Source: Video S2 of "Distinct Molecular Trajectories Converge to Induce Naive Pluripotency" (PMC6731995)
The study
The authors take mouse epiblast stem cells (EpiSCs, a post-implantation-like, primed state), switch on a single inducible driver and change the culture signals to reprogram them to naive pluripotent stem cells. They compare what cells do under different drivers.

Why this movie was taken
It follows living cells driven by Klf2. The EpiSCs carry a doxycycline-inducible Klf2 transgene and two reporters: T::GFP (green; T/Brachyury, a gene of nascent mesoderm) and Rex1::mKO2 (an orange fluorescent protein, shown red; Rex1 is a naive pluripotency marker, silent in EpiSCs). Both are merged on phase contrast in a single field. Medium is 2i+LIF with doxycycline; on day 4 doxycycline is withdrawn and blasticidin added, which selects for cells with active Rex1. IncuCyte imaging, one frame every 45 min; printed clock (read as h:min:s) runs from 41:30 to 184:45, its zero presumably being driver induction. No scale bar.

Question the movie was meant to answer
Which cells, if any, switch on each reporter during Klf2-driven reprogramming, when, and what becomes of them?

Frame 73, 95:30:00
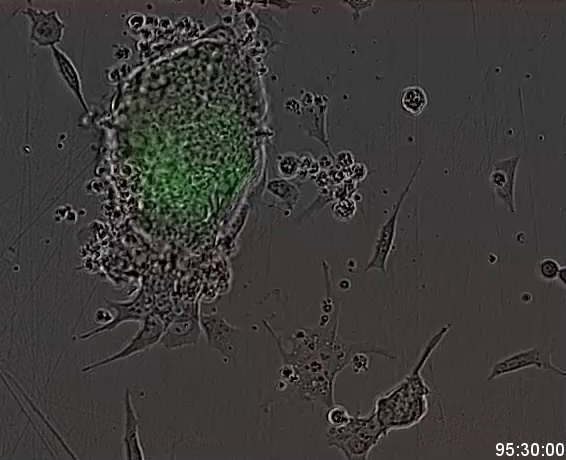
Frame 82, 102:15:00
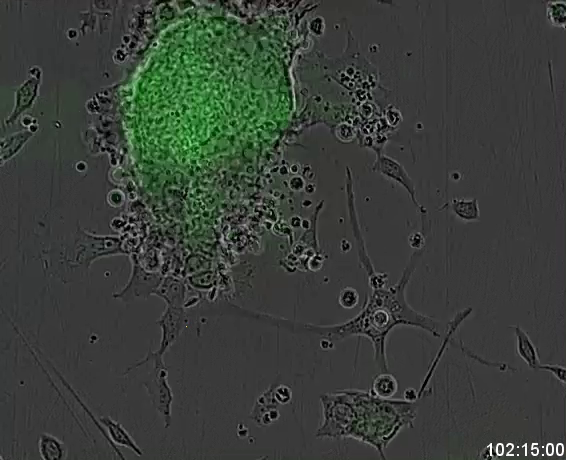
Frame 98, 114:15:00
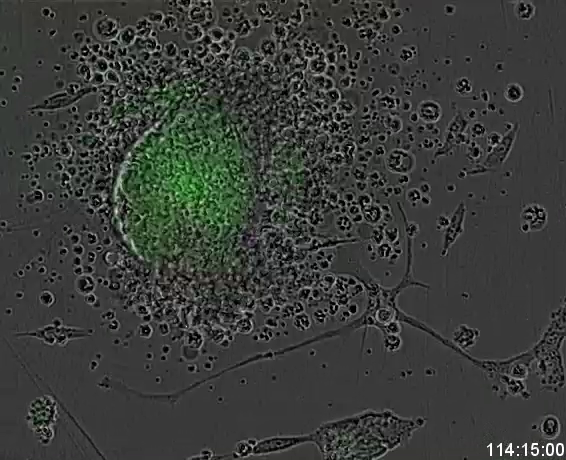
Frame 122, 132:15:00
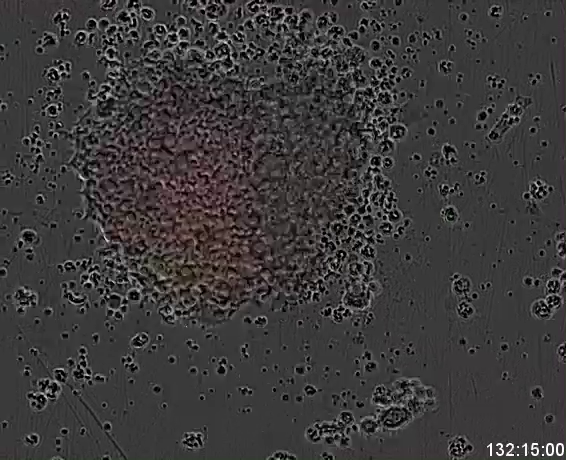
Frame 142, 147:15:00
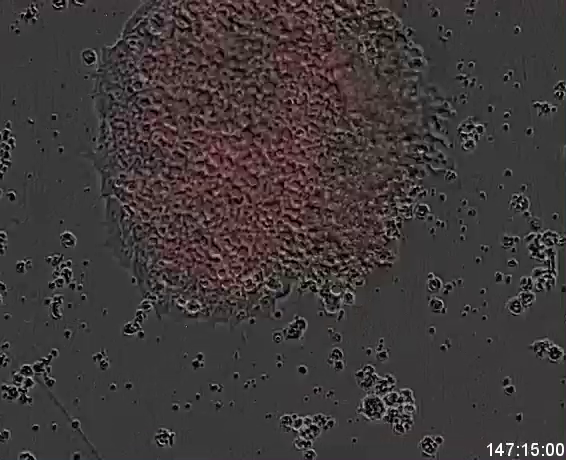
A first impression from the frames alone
Reporter handover crosses the T-positive dome as a spatial front, with a last T-positive strip on the inner flank. Seen: Rex1::mKO2 rises first on the outer side of a dome that is still strongly T::GFP-positive. T then fades there, and a compact strip on the inner flank keeps T longest and stays Rex1-poor before fading. Independent stochastic conversion should look salt-and-pepper, so the ordered progression is unexpected. Inference: neighbours may be coordinated by a local signal, adhesion or access to medium, or the front may reflect which parent colony each domain came from. It also suggests that cells pass through a T-positive state into Rex1 rather than a separate rare population growing out, but overlap in a thick dome cannot prove this.

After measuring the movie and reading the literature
Colony switches reporters side to side, not evenly
In the one reprogramming colony filmed, the naive-cell reporter came on at one side about 8-10 hours before the other, while the mesoderm reporter faded almost everywhere at once apart from one bright patch; patches of related cells, merged colonies or drug selection could explain this without signals between cells.

What cannot be tested comes first. This is one colony in one movie, with no tracked cells, lineage label, z-stack or blasticidin-free control. Pattern and timing are seen; origin and mechanism are not tested.

The pattern is real. In the surviving dome, Rex1 appears first at the lower left, in tissue with about average T signal. The red gradient keeps to the lower-left quadrant or its border in 19 of 19 frames from f98 to f116, and distance from the centre explains almost nothing. Half of each strip's own later red level is reached about 8-10 h later on the inner side. The axis was first chosen by eye, so I repeated the measurement on nine: the lag is graded near the outer-inner direction and nearly flat across it. From f117 the red gradient fades out.

T does not fade as a matching wave. All eight strips drop to a quarter of their maximum within 3-4 h, and green has only a weak gradient through f117. The last green patch is the domain that was already brightest. So the front belongs to Rex1. That the day-4 driver withdrawal sets the clock for T is inference.

At the strip's registered position green is gone by about f120 and red rises from 5.6 at f115 to 24 at f138. That fits conversion, but also replacement. Red goes on into tissue that showed only weak T in this window, while its area grows more than fourfold, so expansion of Rex1-positive cells, or killing of Rex1-poor ones, may drive the later stage.

Order need not mean coordination. Independent cells reached the strongest observed gradient in 0 of 200 simulated colonies, whereas three to five patches of related cells often did. Against this, patch simulations were typically steeper than the real colony, the real lag is graded, and I could not trace any domain back to the aggregates that fused earlier. The missing salt-and-pepper texture proves nothing at cell scale, because the movie's colour is blurred beyond a cell.

T-then-Rex1 is the paper's own conclusion. Figure 3E shows the asymmetry without comment; Figure S3 adds no time-lapse. The nearest opened precedent is EpiSC reversion with Prdm14 and Klf2, where mosaic signal spread to whole colonies. What is left as new is a direction and a lag in one colony. No other movie can test recurrence; the Gata6 comparison was uninformative.

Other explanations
1. Selection and expansion, about 28%: blasticidin kills Rex1-poor cells and Rex1-positive tissue spreads over or into their place. FOR: heavy debris from about f88; the strip reaches into granular material at f113-117; red area grows from about 11,000 px (f108) to 49,000 px (f134). AGAINST: the early order appears while the T/Rex1 domain stays about 19,000-22,000 px. It may well account for the later inward spread. Test needed and not possible here: the same movie without blasticidin.
2. Position-dependent timing (local signal, adhesion, medium access), about 12%. FOR: graded, steady direction in 19 of 19 frames to f116. AGAINST: no rim-to-centre pattern, which simple medium access predicts; direction lost from f117; 1 colony; nothing tests signalling.
3. Depth, tilt or focus, about 7%. FOR: widefield view of a dome; the phase halo is on the outer side. AGAINST: order persists through stage jitter and after normalising each strip to its own later level; green taken in the same views has no matching gradient. Without z-stacks no cell can be called double-positive.
4. Merge or compression artefact, about 3%: red is near zero under the brightest green at f90-94, so it does not simply follow green.
5. Independent cells with no spatial correlation: not compatible with the colony-scale pattern under the simulation's assumptions. Mosaicism finer than the colour blur is not excluded.

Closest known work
PMC3343665 (Gillich 2012; opened, keyword passages) is the nearest: EpiSCs with Prdm14+Klf2 first show mosaic X-GFP that 'frequently spread out to the whole colony'. Same: regional reporter onset then spread in EpiSC reversion. Differs: X-reactivation reporter, LIF/serum on feeders, no T reporter, no measured direction or timing.
PMC6731995 (source; opened): same colony and T-to-Rex1 conversion, pictured in 3E; asymmetry not described in the passages read.
Left as new: direction and 8-10 h lag of Rex1 in 1 colony, and that T loss does not share that gradient.
PMC5707390 (search only): title says reprogramming does not require a primitive-streak-like state; about route, not space.
PMC5399622 (search only): asynchronous exit from naive state with a Rex1 reporter, the opposite direction.
PMC13738419 (search only): spatial organisation in human fibroblast reprogramming by sequencing.

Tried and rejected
Corner-scratch registration failed (errors 0.30-0.43); whole-field texture matching worked (listed scores mostly 0.74-0.92, weakest 0.64 at f116). The G-minus-R centroid offset is noise after f117. Rim-to-centre pattern: tested, absent. A T-loss gradient matching Rex1: tested, weak (R2 0.23 or less through f117). Hand-picked axis: retested on 9 axes, the lag holds only near the outer-inner direction. Cell-scale speckle: uninformative, colour smeared over more than a cell. Tracing parent colonies through f80-91: no firm match. mmc4 as a comparison: run, uninformative. Ten literature searches gave no closer match (two of them on route or reporter only).

